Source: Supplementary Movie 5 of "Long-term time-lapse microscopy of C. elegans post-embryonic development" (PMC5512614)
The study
The authors confine single C. elegans larvae in small hydrogel chambers filled with bacteria as food. They image the moving, feeding animals with very short exposures throughout larval development, and follow cell divisions, cell migration and gene expression.

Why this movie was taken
It belongs to the part on the two distal tip cells (DTCs), which are born at the L1 molt and guide the shape of the gonad as they migrate. The animal is an unc-6(ev400); qIs56 mutant; unc-6 encodes the guidance ligand Netrin. The qIs56[lag-2p::GFP] marker labels the DTC bodies (grey scale); the paper does not identify other bright signal. Single panel, one animal, computationally straightened; anterior is left and the dotted line is the central body axis. Which edge is ventral is not stated in the caption. Chambers were imaged every 20 min; the printed clock gives hours after the L1 ecdysis, 0 to 27 h. Scale bar 20 µm.

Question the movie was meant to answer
How do the two DTCs move over time, along the body and relative to its central axis, in an unc-6 mutant?

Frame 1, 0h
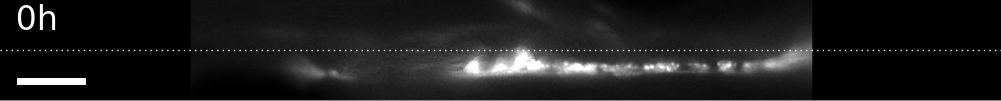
The gonad of this larva is about to be shaped by two distal tip cells (DTCs), one capping each end of the small mid-body primordium. In wild-type hermaphrodites, the DTCs lead the elongating arms away from each other along ventral muscle, one anteriorly and one posteriorly. They then turn dorsally across the epidermis and return toward the mid-body, giving two U-shaped arms. Behind them, germ cells proliferate, kept mitotic by LAG-2 on the DTCs, the Notch ligand whose promoter drives this GFP. Netrin/UNC-6, made ventrally, normally repels DTCs through UNC-5 and UNC-40 during the dorsal turn. This unc-6 mutant tests which parts of the route survive without that cue; in earlier work, dorsal turns often failed while movement along the body persisted.

At the L1 ecdysis, outgrowth has barely begun: a tight mid-body cluster of bright cell bodies, about 20 µm long with its outer peaks about 13 µm apart, lies mostly on one side of the central axis, its tallest member just reaching it. The DTCs are probably in this cluster, but saturation and overlap keep me from assigning each one. The beaded row running posteriorly is probably ventral cord cells expressing the reporter, which would make this side ventral, where DTCs should start.

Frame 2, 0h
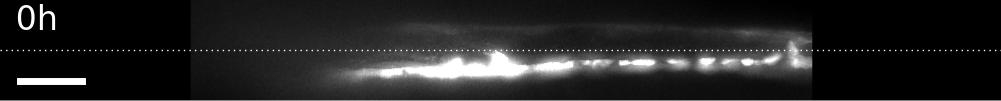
The DTCs show no resolvable outgrowth yet. The two tallest peaks of the mid-body cluster keep almost the same spacing, about 12–14 µm, and both sit roughly 6–7 µm further anterior. A shared offset like this fits the animal's posture or the straightening better than migration, since cells at opposite ends of the gonad should move apart.

The bright signal now continues about 35 µm anterior to its former edge, still on the presumed ventral side. With the clock still at 0 h, that is far too fast for a DTC, which advances only as its gonad arm grows. A separate faint patch already lay in this region at the molt, so other reporter-expressing cells, probably of the ventral cord, have more likely come into focus as the larva moved. The posterior row also resolves into more separate beads, which supports a chain of individual cells, though it doesn't prove their identity. At its posterior end a brighter group now spans the axis, probably tail cells. Saturation still hides which bodies are the DTCs.

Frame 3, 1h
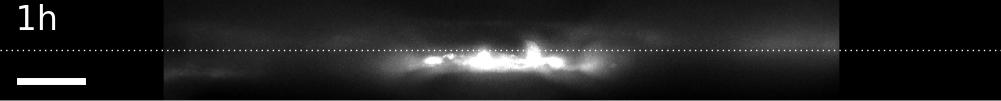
The DTCs still show no clear outgrowth one hour after the molt. The two tallest bodies of the mid-body cluster remain about 14 µm apart, and both lie roughly 8–10 µm further posterior, undoing most of their earlier shared anterior offset. That reversal supports posture or straightening, rather than cell migration, as its cause.

The continuous signal anterior to the cluster and most of the posterior bead chain are no longer visible. A whole row of cells is unlikely to die or clear its GFP this quickly, so these cells have probably left the focal plane as the larva rolled.

With less overlap, an oval body now stands apart about 15 µm anterior to the nearer peak, with smaller bright spots between them. It could be an anterior DTC or another lag-2-expressing cell, such as a ventral cord cell. It wasn't separable earlier, so its position doesn't demonstrate movement. All the bright bodies except the tallest remain on the presumed ventral side, giving no sign of a dorsal turn.

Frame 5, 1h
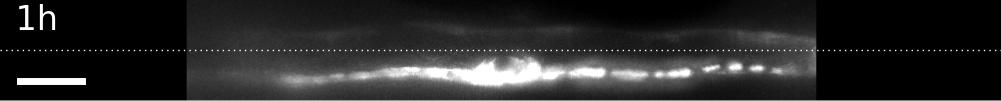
The DTCs have still not visibly begun to separate. The two tallest bodies of the mid-body cluster remain about 14 µm apart, as they have since the molt. They now curve up around a darker gap, as expected if they are the DTCs capping a short gonad whose germ cells lack the reporter. Other lag-2-expressing somatic gonad cells could look similar, so the assignment is only probable.

The anterior signal and posterior bead chain are back, so these cells had left the focal plane rather than lost their GFP. The oval body that stood apart anteriorly now falls in line with this row, making a ventral cord cell likelier than an anterior DTC.

The cluster and row have also shifted together, away from the central axis toward the presumed ventral side. Such a shared shift suggests rolling or straightening, so small distances from the axis can't yet be read as DTC movement.

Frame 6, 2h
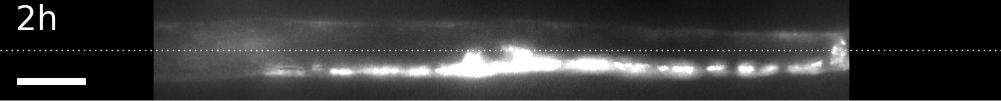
The DTCs still show no measurable separation two hours after the molt. The two peaks that are probably DTCs stand about 13 µm apart, within the earlier 12–14 µm range, so any outgrowth is still too small to resolve. In other work, proliferating germ cells supply the force that pushes the DTCs forward (PMC10723291), so slow early progress is plausible without invoking a guidance defect.

The posterior peak reaches the central axis again, as it did at the molt, and the ventral cord row has also moved slightly toward the axis. This looks more like rolling than a dorsal turn.

A group of reporter-expressing cells spans the axis in the posterior body, about 90 µm behind the cluster. The same group stood at the posterior end of the body while the clock still read 0 h, so it has come back into view rather than newly switched on lag-2. These cells are probably tail neurons or rectal cells, and are too far away to be a migrating DTC.

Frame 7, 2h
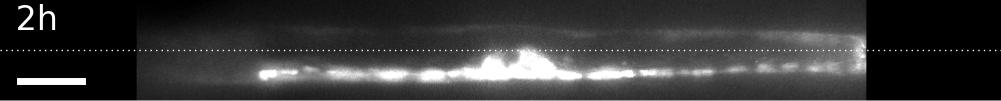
The DTCs still show no outgrowth. The two peaks that are probably DTCs stand about 10–12 µm apart, slightly closer than before. Saturation blurs where each cell's summit lies, and the cluster's outline shifts with focus, so I read this as no separation rather than the DTCs moving back toward each other. The posterior body looks broader and still just touches the central axis, as it did in the last view and at the molt, giving no evidence of a dorsal turn.

The cluster and the probable tail cells have shifted posteriorly together by about 3–5 µm, while the anterior end of the cord row has hardly moved. That fits a small change in stretch or straightening of the larva better than migration. The tail cells and posterior cord cells are dimmer while the most anterior cord cell is brighter, which suggests a different focal plane along the body rather than a change in lag-2 expression.

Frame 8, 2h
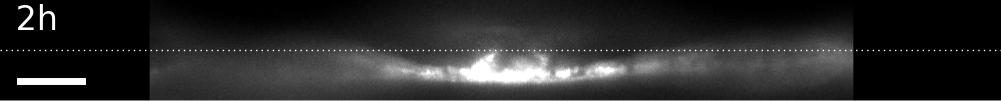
The DTCs may be at the very start of outgrowth, but the evidence isn't yet convincing. The two bodies that are probably DTCs stand about 14–15 µm apart, up from 10–12 µm in the last view. That only returns them to the top of the earlier range, so focus and overlap could explain the change. They again flank a darker gap, consistent with unlabelled germ cells between two capping DTCs, and the posterior body is now dimmer and more ragged than the anterior one. Both reach close to the central axis without clearly crossing it, so neither shows a dorsal turn.

The ventral cord row now bows, with its ends rising toward the axis and blurring, while the tail cells can no longer be distinguished. So broad a change within one imaging interval fits a larva that has bent or rolled, carrying its ends out of focus or out of view, rather than cells migrating or switching off lag-2.

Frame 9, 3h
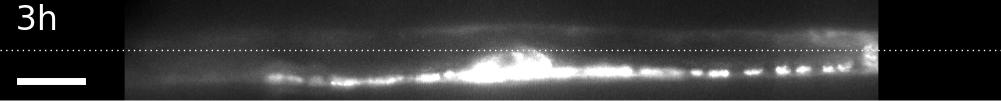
The DTCs still show no sustained outgrowth three hours after the molt. The bodies that are probably DTCs have merged into a low dome only about 12–14 µm across its upper part, so the slightly wider spacing in the last view was not the start of steady separation. A darker gap persists within the dome, consistent with unlabelled germ cells between the two caps. The dome just reaches the central axis, as before, and gives no evidence of a dorsal turn.

The presumed ventral cord is in focus again over most of the body, continuous near the gonad and resolving posteriorly into separate, spaced cell bodies. The probable tail cells are back too, about 100 µm behind the cluster and spanning the axis. Their return together supports the view that the larva had bent or rolled, not that lag-2 expression changed. A faint line also shows along the opposite, presumably dorsal, side, as it has on and off since the molt; it could be neuronal processes or gut autofluorescence, and is too diffuse to be a DTC.

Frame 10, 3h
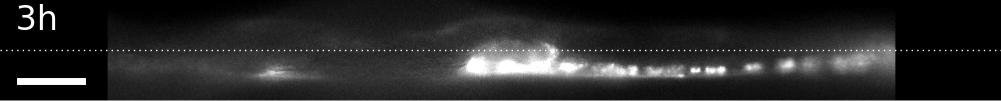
The gonad may be longer than the crowded earlier views revealed, with its probable posterior DTC now curving around one end like a cap. A thin, bright rim arches over a dimmer interior and drops at this posterior end, as expected if somatic cells enclose unlabelled germ cells. The arch spans roughly 22–25 µm, against 12–14 µm across the top of the dome before. That gain is too abrupt for one 20-minute interval of DTC crawling, so a clearer view of the gonad probably accounts for much of it, and outgrowth needs confirmation in later views.

The anterior end is less certain: the brightest body there sits low on the presumed ventral side and could be the anterior DTC or a cord cell. The posterior rim reaches just past the central axis, too little to call a dorsal turn. Most of the anterior cord has faded to one spindle-shaped cell and the tail cells have blurred, consistent with focus change rather than loss of lag-2 expression.

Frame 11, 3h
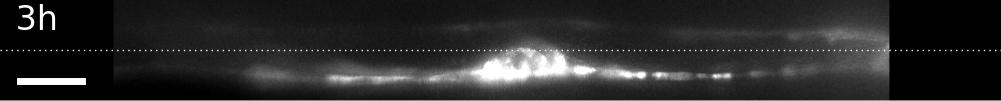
The gonad keeps most of its newly visible length, but the DTCs do not extend it further. The domed cluster spans about 24 µm, close to its length in the last view and clearly longer than the earlier compact dome, so modest outgrowth is now plausible. Its two ends have shifted posteriorly by about 5 and 3 µm, which fits posture or straightening better than two DTCs moving apart.

The simple picture of a rim around a dark interior weakens: several bright bodies now fill the dome, probably labelled somatic gonad cells or overlapping cord cells, so neither DTC can be assigned securely. The dome's top only reaches the axis near its middle, giving no sign of a dorsal turn.

The anterior cord row has returned, confirming that it had left focus. The thin line on the presumed dorsal side can again be followed to the tail, as at 2h, so this is a return to focus rather than growth; neuronal processes and gut autofluorescence both remain possible.

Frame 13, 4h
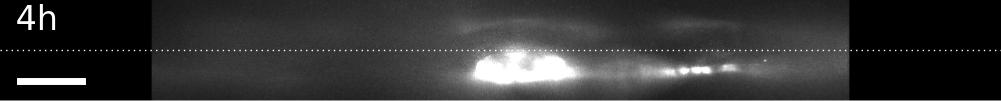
The two DTCs have probably begun to push the gonad apart. The domed cluster now spans about 29 µm, up from 24 µm, and for the first time its ends have shifted in opposite directions, roughly 2 µm anteriorly and 2–3 µm posteriorly. Earlier shifts carried both ends the same way, as posture would. Glare could broaden the saturated outline, but the gonad had already reached nearly this length earlier in the interval, when a bright rim with strong ends enclosed a dimmer interior. That revives the picture of labelled cells capping unlabelled germ cells, which are probably proliferating behind the DTCs.

Both ends stay on the presumed ventral side, and only the middle of the dome touches the axis, so neither DTC is turning. Early separation without Netrin fits its main role in the later dorsal turn.

The anterior cord and tail cells have left focus or view again. The faint line opposite the gonad remains unidentified.

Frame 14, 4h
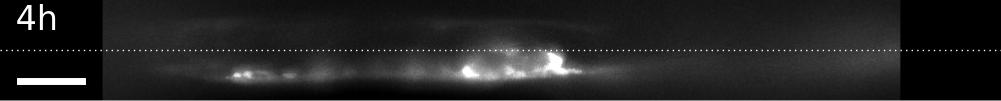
The two probable DTCs now stand out at opposite ends of the gonad, with dimmer tissue between them, which strengthens the view that they cap a growing stretch of unlabelled germ cells. Their brightest points lie about 24 µm apart, compared with 12–14 µm between the two peaks followed earlier. The whole labelled gonad is still only about 30 µm long, or slightly more if the thin posterior extension belongs to it. This interval therefore mainly reveals separation already achieved, rather than a new burst of migration.

The anterior body sits low on the presumed ventral side, while the posterior one stands taller and stops just short of the axis. A posterior peak reached that level at the molt, so this isn't a turn.

Weaker spots low in mid-gonad could be cord cells or the anchor cell precursors, which express lag-2 at this stage in other work. The cord is now visible anteriorly but not posteriorly, as a tilt in focus would produce.

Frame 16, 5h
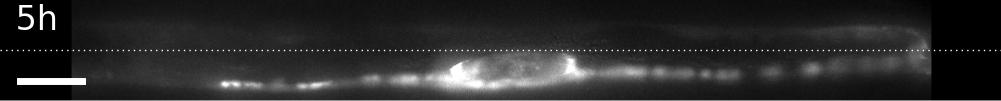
The two probable DTCs now cap opposite ends of a longer gonad, the clearest evidence so far that outgrowth is under way. Their bright caps lie about 33 µm apart, against 24–25 µm in the last view. They enclose a dim, mottled interior, as expected if unlabelled germ cells are filling the space behind them. Most of the gain came late in the interval. The distance between the anterior cord and tail grew only about 4% over that step, so body stretch explains little of it, though overlap with the cord blurs the anterior cap and may exaggerate the jump.

The posterior DTC approaches the axis while the anterior one sits lower, but both remain on the presumed ventral side, so neither is turning. Movement along the body is therefore proceeding without Netrin.

The ventral cord is resolved again as separate cell bodies. The faint line opposite it now curves toward the tail cells, making a neuronal process likelier than gut autofluorescence.

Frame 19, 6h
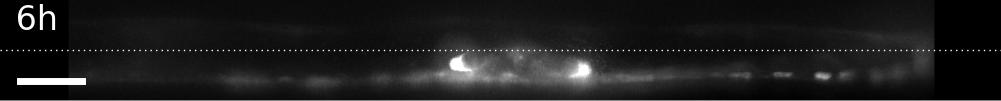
The two DTCs are now clearly distinguishable as compact crescents, each with its hollow side facing the gonad, as expected of cells cupping the germ cells behind them. With the cord near the gonad dim, neither cap blends into it, so I'm now fairly confident of both assignments.

Outgrowth continues, but slowly. The caps lie about 36 µm apart, against 33 µm an hour ago at nearly the same visible body length. Along the way the spacing fell to about 27–31 µm in views where the body also measured shorter. Posture and glare therefore swing the distance by more than the net gain, making a rate from this hour unreliable.

The caps have traded heights: the anterior DTC is now slightly nearer the axis, and the posterior one lower. The anterior cap briefly reached the axis, then dropped back, which fits rolling better than a failed turn. Both DTCs remain on the presumed ventral side, consistent with ventral outgrowth not needing Netrin.

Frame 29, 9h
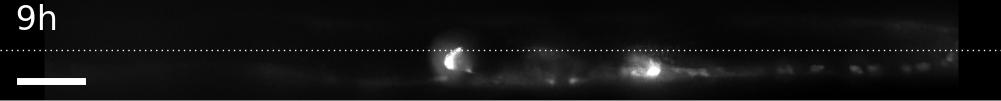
The two DTCs are now in sustained outgrowth, each leading its end of the gonad away from mid-body. Their caps lie about 58 µm apart, up from 36 µm, and the gap widened at every step, so this is no longer posture. The visible body is only about 5% longer, which accounts for perhaps 2 µm. The rate is roughly 7 µm/h, or 3–4 µm/h per cell if shared equally. Using the tail cells as a reference, the anterior DTC moves away and the posterior one closes in, so both arms probably contribute.

The caps have stayed cup-shaped, and thin processes reached back from them along the dim tissue behind. This fits DTCs embracing the germ cells that they keep mitotic, whose proliferation probably helps push them forward.

The anterior DTC sits nearer the axis and briefly straddled it, but is now back mostly on the presumed ventral side with only its upper tip at the axis. The posterior DTC stays lower. Neither is turning, and Netrin loss has not blocked outgrowth along the body.

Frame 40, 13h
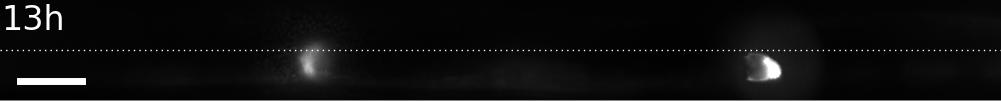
Both DTCs have sped up and now travel rapidly along the body at the tips of the lengthening gonad arms. The gap between their caps grew at every sampled step, from about 58 to 134 µm. That is about 20 µm/h, or about 10 µm/h per cell if shared equally, well above the earlier 7 µm/h for the pair. With the body ends out of view, I can't subtract growth or stretch. Both caps still open toward mid-gonad, with trailing edges that probably embrace germ cells. In other work, proliferation of those germ cells supplies the propulsion (PMC10723291), though this reporter doesn't show the force.

The anterior DTC lay several micrometres past the axis at 12h, but it has returned to straddle it, mostly on the presumed ventral side. That reversal isn't a completed dorsal turn. The DTCs alternate in sharpness, and the blurrier one usually sits nearer the axis. This fits a rolling larva whose arms lie at different depths, as expected from the known right-anterior, left-posterior arrangement. Longitudinal migration therefore remains robust without Netrin.

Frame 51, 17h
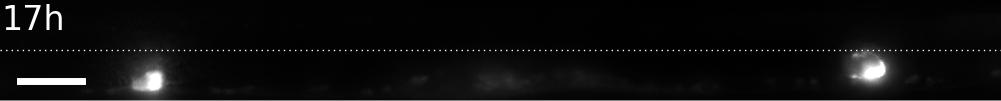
Outward migration slows after a fast run, and the anterior DTC now appears to be reversing without having crossed to the dorsal side. The caps separated from about 135 to roughly 200 µm by 15h, faster than before, then gained only about 10 µm by 17h. Individual steps are uneven, including one brief shortening, so posture still affects the rate.

Until 16h the anterior DTC led with its bright body and opened toward mid-gonad. Now its brightest part faces mid-gonad and a dimmer portion lies anteriorly, as if the cell were swinging around the arm's tip. It sits about 9 µm from the axis, level with the faint ventral cord row. This fits a turn-back along the ventral side, known when Netrin is lost, but return movement must confirm it.

The posterior DTC still faces outward. It lay beyond the axis at 15h but returned within the hour, fitting rolling better than dorsal migration.

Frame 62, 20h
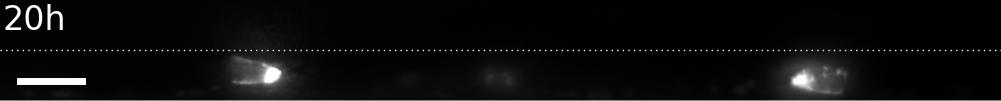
Both DTCs have now reversed and are returning toward mid-body without having crossed dorsally, which confirms the ventral turn-back suspected for the anterior cell. The posterior DTC turned soon after it: its bright body swung from the outward side of its cap to the mid-gonad side early in the interval. Each cell now leads inward with a sheath trailing about 15 µm toward the turn, probably embracing germ cells.

Spacing peaked near 230 µm at 18h, as the cells rounded the arm tips, and eased to about 209 µm by 19h. The return then became rapid. The caps closed from about 209 to 154 µm in the last 80 minutes, about 20 µm/h per cell. Both approached the steady faint mid-gonad spot by similar amounts, about 26–28 µm, so this isn't one-sided drift, though body shortening could inflate the rate. The earlier pause may reflect turning or a molt.

Both bodies stay several micrometres on the presumed ventral side. Without Netrin, the dorsal step has apparently failed, while the program reversing longitudinal migration still ran.

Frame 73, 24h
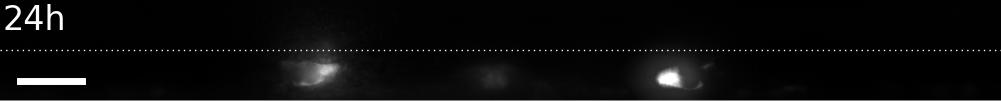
Both DTCs keep returning toward mid-body along the presumed ventral side, so the turn-back now looks like sustained inward migration, still without a lasting dorsal step. The gap between their bright bodies falls from about 153 to 100 µm, or roughly 7 µm/h per cell if shared equally. Progress is uneven: spacing barely changes at first, then narrows mostly between 21h and late 23h. The earlier 20 µm/h was therefore a short burst, perhaps exaggerated by posture.

Measured from the faint mid-gonad spot, the posterior DTC gains about 35 µm and the anterior one about 17 µm net. Most of this difference comes from a joint anterior shift at the end, which fits straightening better than one cell retreating.

The anterior DTC reached the axis late in 23h, with one trailing process across it, then dropped back several micrometres and blurred. That brief excursion fits rolling better than a delayed dorsal turn. Sheaths still trail outward from both cells, probably embracing germ cells. Reversal along the body thus continues without Netrin.

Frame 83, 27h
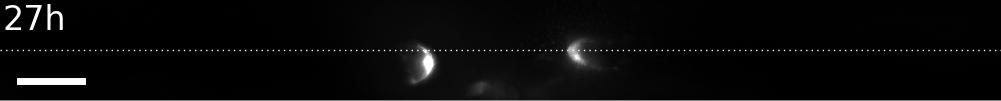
Both DTCs complete most of their return toward mid-body by the end of the movie, still without a lasting crossing to the presumed dorsal side. The gap between their bright bodies falls from about 98 to 42 µm, slowly until 25h and faster from 26h. Measured from the faint mid-gonad spot, the anterior DTC gains about 33 µm overall. The posterior one stays roughly 51–56 µm away until early 26h, is about 45 µm away late in that hour, and ends about 27 µm away. In the last 20 minutes alone the gap shrinks by about 18 µm, probably too fast for migration, so body shortening or a shift of the gonad probably contributes.

The caps change from narrow, trailing cones to broad crescents, as expected if each DTC is spread over a widening arm full of germ cells.

The anterior DTC reaches the axis late in 26h, and at 27h its centre briefly lies about 2 µm past it. In the final interval it drops back several micrometres while the posterior one rises to straddle the axis. Such opposite movements fit a rolling body with its arms on different sides better than a dorsal turn, though a late partial dorsal shift of the posterior cell can't be excluded. Without Netrin, the dorsoventral step thus fails or stays incomplete, while outgrowth and reversal along the body persist.

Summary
Each distal tip cell (DTC) caps a gonad arm and leads its elongation. In other work, LAG-2 on these cells keeps the germ cells behind them mitotic, and germ cell proliferation pushes the arms outward (PMC10723291). For about 3 h after the L1 molt, no steady DTC separation could be resolved in the crowded mid-body cluster. By 4–5 h, two probable DTCs stood at opposite ends of a lengthening gonad, about 25–33 µm apart. They separated slowly to about 58 µm at 9h, then faster to about 134 µm at 13h and 200 µm at 15h. Spacing levelled off at about 209–230 µm between 17h and 19h. The anterior DTC began to reverse near 17h and the posterior one soon after. Both then returned, unevenly, to about 42 µm apart at 27h, with no lasting dorsal crossing. Without Netrin, the dorsal step thus failed or remained incomplete, while outgrowth and reversal along the body persisted. The two kinds of movement are therefore separable.

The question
The movie answers this clearly for movement along the body and well, though less finely, for movement relative to the axis. The DTCs move apart (4h, 9h and the views to 15h), pause and reverse (17–20h), then return toward mid-body (to 27h). Both travel mostly on the presumed ventral side, averaging about 6–8 µm from the axis during the return. In the study's wild-type animal (Supplementary Movie 4), both DTCs start on this same side. They cross at about 13h, at a similar spacing of about 217 µm, and return mostly 3–10 µm on the other side. That contrast supports the ventral assignment and a failed dorsal step here. Each mutant DTC passed the axis only briefly (anterior at 12h and 27h, posterior at 15h), which fits rolling. At 27h the posterior one straddles the axis, so a late partial shift can't be excluded. Early overlap, posture and one animal per genotype limit precision.

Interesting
First, the DTCs reverse within about an hour of each other, near the spacing at which the wild-type pair turns, without crossing dorsally. In other work the turns occur in late L3, timed redundantly by daf-12, lin-29 and dre-1, and single mutants turn normally (PMC4072510). The same timer could trigger the Netrin-independent reversal; that is a guess. Score molts and DTC position in many unc-6 animals, with double rather than single timing mutants.

Second, the caps change from outward-leading crescents to inward-leading cells trailing sheaths of about 15 µm, then to broad crescents at 27h. The DTC may remodel its grip on germ cells as the arm turns and widens. I'm confident of the shape changes, less so of the contact. Membrane-labelled DTCs and germ cells, imaged in three dimensions, would test it.

Third, this animal's outgrowth starts late. Its DTCs are about 58 µm apart at 9h, a spacing the wild-type animal passes near 6h, although body lengths are similar at 5h. Outward speed afterwards is about the same (21 against 23 µm/h), so it reaches full spacing roughly 4 h later. Netrin loss could delay the start, but ordinary variation or slower germ cell proliferation could too. Confidence is low with one animal each; siblings imaged together, with germ cell counts, would decide.

